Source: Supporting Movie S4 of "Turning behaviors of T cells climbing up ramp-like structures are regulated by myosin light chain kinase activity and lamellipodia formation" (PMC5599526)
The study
The authors make surfaces with ramp-like structures about 5 µm high from a UV-cured polymer, coat them with the adhesion molecule ICAM-1, and film mouse T cells (DO11.10 T cell blasts) that crawl up to the ramps. They use inhibitors and live imaging to ask which molecules affect how the cells move there.

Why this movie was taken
It belongs to a set showing myosin light chain (MLC) in T cells at the ramp under different treatments. The cells express MLC-GFP and were treated with ML7, an inhibitor of myosin light chain kinase; companion movies show control cells and cells treated with CK636, an Arp2/3 inhibitor. Pseudo-colour shows relative MLC-GFP fluorescence intensity. The yellow vertical line marks the interface between the lower plane and the ramp; which side is the ramp is not stated. Single panel, one image every 2 s, clock in mm:ss from 00:00 to 03:24. Scale bar 10 µm.

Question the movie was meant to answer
Where is MLC-GFP in an ML7-treated T cell at the ramp, does its distribution change over time, and how does the cell move?

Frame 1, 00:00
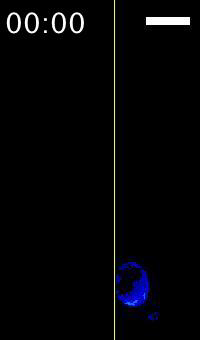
A T cell crawls by pushing its front forward with Arp2/3-branched actin, gripping ICAM-1 through the integrin LFA-1, and squeezing its rear with myosin II. Phosphorylation of the myosin light chain (MLC) switches on that contraction, and in crawling T cells myosin II is generally enriched toward the rear, in the uropod. ML7 blocks one of the kinases that phosphorylate MLC, although others, such as ROCK, may still act. MLC-GFP shows where the light chain is, not whether it is phosphorylated, so the movie asks whether a cell with reduced MLCK activity still redistributes MLC and how it moves at the ramp edge.

At the start, the cell is compact and oval, about 7 by 10 µm, with one flank lying along the interface. MLC-GFP is already uneven: the signal is low overall, forms a rim at the cortex, and is strongest at one end and along the flank facing away from the interface. The dim area inside, toward the interface, is probably the nucleus, which excludes the protein. A small, faint MLC-GFP patch just beyond the brighter end may be a thin tail out of focus or a shed fragment. If that end is the uropod, the cell should move away from it along the edge, but one frame cannot show direction.

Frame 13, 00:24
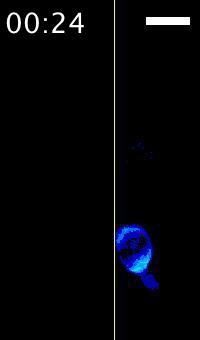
The T cell is crawling along the interface without crossing it, led by the end opposite the MLC-rich pole, which fits that pole being the rear. Front and rear each advance about 8 µm in 24 s, near 20 µm/min, so the cell keeps pace at both ends with little net stretching. At this ML7 exposure, rear retraction is evidently not blocked; ROCK-driven myosin activity or weak adhesion may suffice.

The faint patch travels behind the body and is now joined to it, so it is a thin uropod tail rather than a shed fragment. MLC-GFP stays concentrated at the body's rear, just ahead of the tail, while a second, weaker pool builds from about 00:08 as a cap at the front, strongest on the interface side. The probable nucleus separates them. Front, rear and tail all brighten together at 00:24, so a focus change could explain that rise better than new recruitment.

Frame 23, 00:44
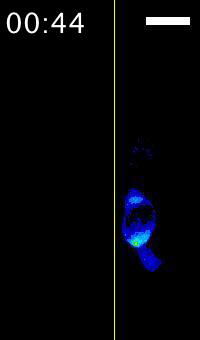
The T cell turns slightly away from the interface and begins to stretch because its front now outruns its rear. The front advances about 8 µm in 20 s, the body's rear about 6 µm and the tail tip only about 4 µm, so the uropod tail lengthens behind a narrower body. A tail still held by LFA-1 on ICAM-1 could explain the lag. In other T cells ROCK inhibition leaves the uropod stretched into an attached tail (PMC2808253), so rear release depends on more than MLCK, and the lag need not come from ML7.

The interface-side front MLC-GFP cap fades by 00:28 as that flank leaves the edge, and stays weak at 00:34 although the tail is bright again, so focus alone is unlikely to explain its loss. The front then narrows into a blunt point, with a compact MLC pool just behind its tip at 00:44. The rear pool shifts from the outer flank across the body's rear and sharpens beside the tail base from 00:34. ML7 therefore does not prevent MLC redistribution, although the final peak coincides with another whole-cell brightening.

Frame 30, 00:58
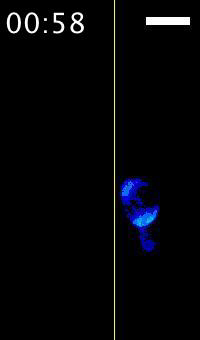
The T cell's front nearly stalls while its rear keeps coming, so the stretch of the previous interval reverses. The front gains about 2 µm by 00:52 and then almost nothing, whereas the body's rear and the tail each advance 4 to 5 µm, shortening the body by about 2 µm. The tail swings into line behind the body and thins to a stalk with a small knob. Retraction thus still works under ML7, and the tail is no longer lagging; residual myosin activity, perhaps ROCK-driven, or release of LFA-1 adhesions could explain this.

As the front bends back toward the interface, it rounds, and its MLC-GFP forms a crescent on the interface-side flank from 00:54. In the same step, between 00:52 and 00:54, the rear pool loses its sharp peak, and it stays broad but strong to 00:58. These opposite changes argue against focus alone. The front pool has now strengthened twice on the interface side near the edge, so local contact may recruit MLC there, though a coincidence with turning is possible.

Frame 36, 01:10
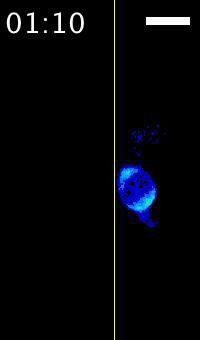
The T cell resumes crawling along the interface as a compact, rounded body, still without crossing, while its uropod tail is drawn in. The front holds still until about 01:00, then gains nearly 3 µm by 01:10. The body's rear advances slightly farther, and the tail tip about 5 µm, shortening the tail by roughly a third. Tail recovery therefore continues under ML7, probably through ROCK-driven contraction, release of LFA-1 adhesions, or both.

MLC-GFP stays in two opposed pools throughout. The front pool moves from the interface-side flank to the front shoulder, while the rear pool forms a crescent biased toward the outer flank. The flank remains beside the edge as this happens, so edge contact alone does not explain where front MLC collects; turning or flow of cortical actin may contribute. Whole-cell brightness flickers, so the stronger signal at 01:10 is not clear evidence of recruitment. Faint speckles ahead of the cell brighten with it and may be a very dim neighbour or background, not a protrusion.

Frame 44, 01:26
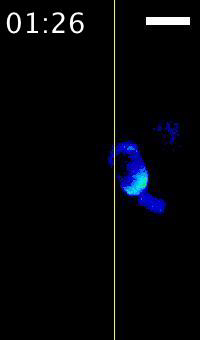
The T cell turns its front toward the interface and, by 01:26, extends a rim of its leading flank about 1.5 µm past it, the first crossing seen; the body and tail stay on the original side. The front advances about 5 µm in 16 s and the body's rear about 3 µm, so the cell stretches again. The uropod tail thickens and swings outward instead of shortening further, so its earlier recovery has stopped, perhaps because LFA-1 still holds it.

MLC-GFP shifts toward rear dominance. Both pools dim after 01:12, but by 01:26 the rear regains roughly its 01:10 strength while the front keeps only a small spot, so focus or flicker across the whole cell cannot explain the difference. The front may have lost MLC as it extended, or its edge portion may have left the focal plane. The dark gap there is probably the nucleus, perhaps enlarged by defocus. The faint speckles drift independently outward, favouring a dim neighbour.

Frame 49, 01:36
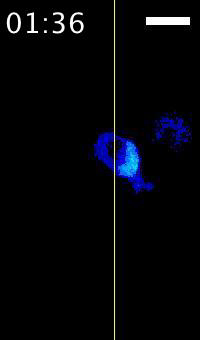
The T cell commits to crossing the interface. Its front extends steadily from about 1.5 to 4.5 µm past the edge, so nearly half the body's width now lies on the other side, probably driven by Arp2/3 actin and new LFA-1 grip on ICAM-1. The body's rear advances about 4 µm, keeping pace, and the tail tip more than 5 µm. The tail thins and shortens, resuming the retraction that had paused, so MLCK inhibition has not left the rear anchored.

The dark, probable nucleus stays in the front half and now straddles the edge, enclosed by a thin MLC-GFP rim, so the cell's bulkiest part is not blocked there.

MLC-GFP largely leaves the front: its small spot is gone by 01:28. From 01:32 the rear pool spreads forward along the outer flank, forming by 01:36 a long crescent on the side opposite the new heading. This suggests the contractile rear is realigning with the turn. Whole-field brightening at 01:36 may exaggerate its strength, though not its position. The faint neighbour now shows a ring-like outline, supporting a second, dim cell.

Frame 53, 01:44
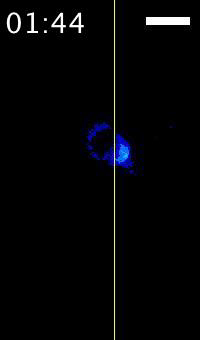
The T cell carries most of its body across the interface, with the MLC-rich rear following behind the probable nucleus. The front reaches about 6 µm past the edge, and front and rear each move 2 to 3 µm, so the crossing continues without a stall. The dark nuclear region, straddling the edge at 01:36, now lies almost wholly beyond it. The uropod tail shortens to a faint stub as its tip comes in about 6 µm, although dimming may hide its thinnest part. Retraction therefore keeps pace under ML7, perhaps through ROCK-driven contraction and LFA-1 release.

The long MLC-GFP crescent appears as a compact pool at the body's rear from 01:40. Almost all of this shortening falls in the 2 s from 01:38 to 01:40, when the whole field dims, and the pool then keeps its length. A change of focus or height as the cell crosses could therefore have trimmed the crescent, and cortical flow gathering myosin behind the new heading is not needed to explain it; only the pool's trailing position is secure. The same dimming thins the front rim and enlarges the dark area, so nuclear growth need not be inferred. A weak front rim partly returns by 01:44 while the neighbour stays nearly invisible, hinting at slight front recovery, but the rear remains dominant.

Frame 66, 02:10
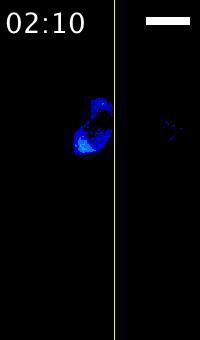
The T cell finishes crossing the interface, then repolarises and turns along the edge. By 01:56 its trailing flank has come about 4 µm up to the line, and no tail remains visible, so clearing the rear still works under ML7. The flank that led the crossing then stalls about 9 µm beyond the interface. The front next to the edge gains more than 3 µm by 02:10 while the opposite end moves only about 1 µm, so the cell stretches.

The MLC-GFP pool that trailed the crossing fades from 01:48. A separate patch appears at the far corner by 01:52, joins the edge-side flank and becomes the main peak by 02:10, leaving a weaker front cap across the probable nucleus. Part of the former front has thus become the rear, probably through new recruitment plus cortical flow carrying myosin there. Dimming at 01:48–01:52 and brightening at 02:10 affect intensity, not this relocation. The missing edge-side rim could be out of focus, so a small overlap with the interface remains possible.

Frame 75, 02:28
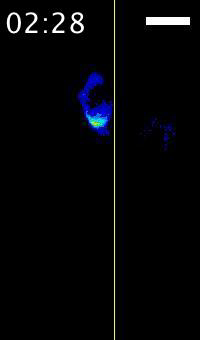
The T cell completes its turn and crawls along the edge on the far side of the interface as a clearly polarised cell, with a concentrated MLC rear. The front gains nearly 2 µm by 02:16 while the rear barely moves; the rear then advances more than 5 µm by 02:28, outpacing the front and returning the cell to about its 02:10 length. Overall speed, near 20 µm/min, matches the first run along the edge.

The rear MLC-GFP pool sharpens from a broad corner patch into a tight crescent behind the probable nucleus, peaking from 02:22. It intensifies at 02:22–02:24 while the front cap stays weak and the neighbour is invisible, so whole-field flicker cannot explain it. The build-up coincides with faster retraction, suggesting that ROCK or remaining MLCK activity still drives rear contraction, although MLC-GFP does not report phosphorylation.

The rear also swings toward the interface as the front edges away. At 02:28 a small, dim stub extends behind the peak, probably a re-forming uropod tail, though whole-field brightening may simply reveal it.

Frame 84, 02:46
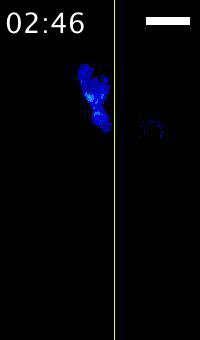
The T cell keeps pulling its body forward while its uropod tail stays anchored beside the edge. The stub seen at 02:28 is therefore a real tail. The rear MLC-GFP pool, marking the body's rear, advances steadily by about 6 µm, but the tail tip moves less than 1 µm, so the tail lengthens to roughly 5–6 µm. By 02:44 it is a swollen lobe joined by a narrow neck. LFA-1 still gripping ICAM-1 could explain this, since T cells with myosin IIA blocked can show very elongated uropods (PMC3777879); snagging at the edge is also possible. An untreated cell on a flat surface in a companion movie also trails a uropod several micrometres long, so a tail alone is not a sign of ML7.

The visible front gains almost 2 µm, mostly by 02:36. After that its apparent halt cannot be trusted: signal along the front is close to the lowest level displayed, and the flank facing the interface shows no rim at all, so MLC-poor front may lie unseen ahead of it. Shortening of the body and shrinkage of the probable nucleus cannot be judged for the same reason.

The intense rear MLC peak is lost by 02:32 and does not recover when the whole field brightens at 02:34, so flicker cannot explain it. A weaker crescent remains at the body's rear, and a minor second pool appears at the neck and in the lobe from 02:44.

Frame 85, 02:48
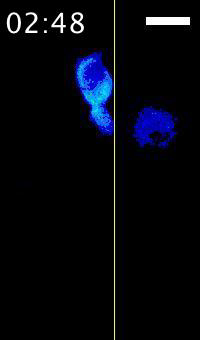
The T cell is still stretched between an advancing body and a tail held beside the edge, with MLC-GFP gathered where they join. The tail tip stays in place within about 0.5 µm over these 2 s, so LFA-1 adhesion or snagging probably still holds it.

The neighbour brightens at the same moment into a nearly whole cell, so the overall rise is a focus or exposure change, not recruitment. It does show the layout better: MLC-GFP cups the rear of the oval, probable nucleus, is strongest at the neck and interface-side flank, continues into the tail, and thins into a rim along the outer flank. The front corner toward the interface is MLC-poor, as expected of a protruding edge.

That corner lies nearly 3 µm beyond the front visible at 02:46, too far for 2 s of crawling at this cell's speed. It was therefore already there but too dim to be displayed. From 02:28 the front has really gained about 4.5 µm, not 2, so front and body have kept advancing together and only the tail has lagged.

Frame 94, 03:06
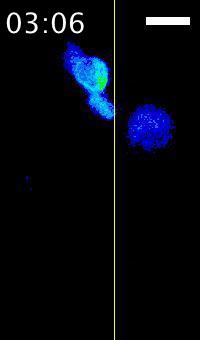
The T cell swaps its old front for a new protrusion aimed away from the interface, while its held tail comes free and is towed along. The MLC-poor front corner seen at 02:48 is replaced by a rounded MLC-GFP rim by 02:52, and the front makes little headway until about 03:00. An MLC-poor lobe, faint at the outer front shoulder from 02:56, then extends to roughly 4 µm by 03:06, probably pushed by Arp2/3-branched actin.

The tail tip swings against the interface and laps it by about 1 µm between 02:52 and 02:58, then draws back. Over the interval tip and neck advance about 3 µm along the edge, near 10 µm/min, so the tail keeps its length. LFA-1 adhesions there have probably begun to slip or release, but contraction has not drawn the tail in.

MLC-GFP concentrates on the interface-side rear flank, roughly opposite the new lobe. Its peak signals at 02:54 and 03:06 match brightening of the neighbour, so only its position is secure: it persists through the dim 03:00. MLC polarity is therefore turning with the cell despite ML7. The filled-in nuclear region at 03:06 may reflect focus or height.

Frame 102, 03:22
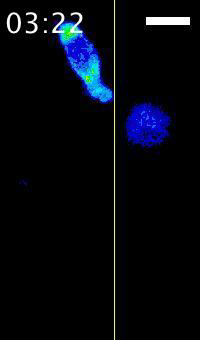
The T cell commits to its new front: its body moves into the lobe extended at 03:06, and front and tail then advance together on the same side of the interface. The front leads at first, gaining about 2.5 µm by 03:16 while the tail gains about 1.5 µm; in the next 6 s each gains about 2 µm, near 20 µm/min. Overall length stays near 20 µm, so the tail now keeps up. It thickens and its neck smooths, so LFA-1 release plus residual, perhaps ROCK-driven, contraction probably moves the rear.

The lobe, MLC-poor at 03:06, gains MLC-GFP from 03:08 and holds a strong cap by 03:16 that persists at 03:20–03:22 as the neighbour dims, so flicker cannot explain it. Cortical actin recruiting myosin behind an Arp2/3 protrusion could do this; so could a bleb rebuilding its cortex. The interface-side pool is brightest at 03:10–03:12, partly with a brightening of the neighbour, then shifts rearward to the neck, probably by cortical flow. The dark, probable nucleus reappears between the pools, in the front half. ML7 thus leaves MLC able to form two poles.

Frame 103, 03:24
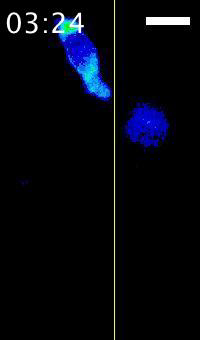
The T cell keeps crawling along its new heading, away from the interface, with front and tail still moving together. In 2 s the front gains about 1 µm and the tail tip a little over 0.5 µm, so rear retraction continues under ML7, although such small steps cannot show whether the cell is stretching.

MLC-GFP stays in two pools on either side of the dark, probable nucleus. The front cap holds its strength, while the two small peaks at the body's rear fade into a broad band that runs through the neck into the tail. The neighbour dims slightly too, so this is not clear evidence of MLC loss.

Over the movie, MLC-GFP favours the rear but repeatedly relocates as the cell turns, with an intermittent front cap. An untreated cell in a companion movie instead keeps its MLC massed at the rear throughout its crossing, so the front cap may come from ML7, but one cell of each cannot show it. This cell crosses the edge once and keeps moving on both sides, probably with residual MLCK or ROCK activity.

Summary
A crawling T cell extends its front with Arp2/3-branched actin, grips ICAM-1 through LFA-1 and pulls in its rear with myosin II. MLC-GFP shows where the light chain gathers, not whether it is phosphorylated. Under ML7, this cell runs along the interface, MLC-rich end trailing, with net movement of roughly 50 µm in 204 s. Until 01:10 it stays on one side, while a second MLC pool comes and goes at the front. It turns into the edge by 01:26 and crosses by about 01:56, its probable nucleus preceding an MLC-rich rear (01:44). It then repolarises, turning part of its former front into a new rear by 02:10, and follows the far side. From 02:28 to 02:48 its front and body advance while its tail stays put, held probably by LFA-1 or snagging. The tail moves again by 03:06 as a new lobe forms. By 03:24 the cell heads away from the edge, with MLC at both poles.

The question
The movie answers most of it. MLC-GFP is cortical and usually concentrates at the body's rear (01:44, 02:22–02:28), but front and rear pools coexist at 01:10 and 03:24, when the front cap is the stronger, although the clock overlaps it. The distribution clearly changes: the front empties during crossing (01:26–01:36), and a new rear forms at 01:52–02:10. Whole-field flicker, and a lasting jump in brightness of both cells at 02:48, make intensities less reliable than positions. The cell keeps moving, reaching about 20 µm/min, follows the edge, crosses it once and leaves it. The supplement describes the cell as climbing, so the far side is probably the ramp; dimming during the crossing fits a cell leaving the focal plane. In the companion untreated cell, MLC stays massed at the rear throughout the crossing, with only a faint front rim. The front cap here may thus be an effect of ML7, but this is one cell per condition.

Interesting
First, MLC-GFP builds a cap in a lobe that starts MLC-poor (03:06–03:16). This could be a bleb rebuilding its cortex, or myosin recruited behind branched actin. I am fairly sure of the cap and unsure of its cause. Dual imaging of MLC and F-actin with a membrane marker, with and without CK636, would separate these.

Second, the cell repolarises just after crossing (01:44–02:10), as the leading flank stalls. The change in surface slope may reset polarity, but one event could be chance. Many crossings in both directions, compared with turns on flat ICAM-1, would test this.

Third, the cell stretches and shortens repeatedly. With its tail it measures about 16 µm at 00:24, 19–20 at 00:44, 16 at 01:10 and 19 at 01:26, and it is again 19–22 from 02:48, after the tail has stayed put for 20 s. Slow LFA-1 release could explain the lag; its link to ML7 is a guess, because an untreated cell on a flat surface also trails a long uropod, and in other T cells blocking ROCK stretches the tail (PMC2808253). Imaging tail adhesions and phospho-MLC under ML7 or ROCK inhibition, against untreated cells, would help.

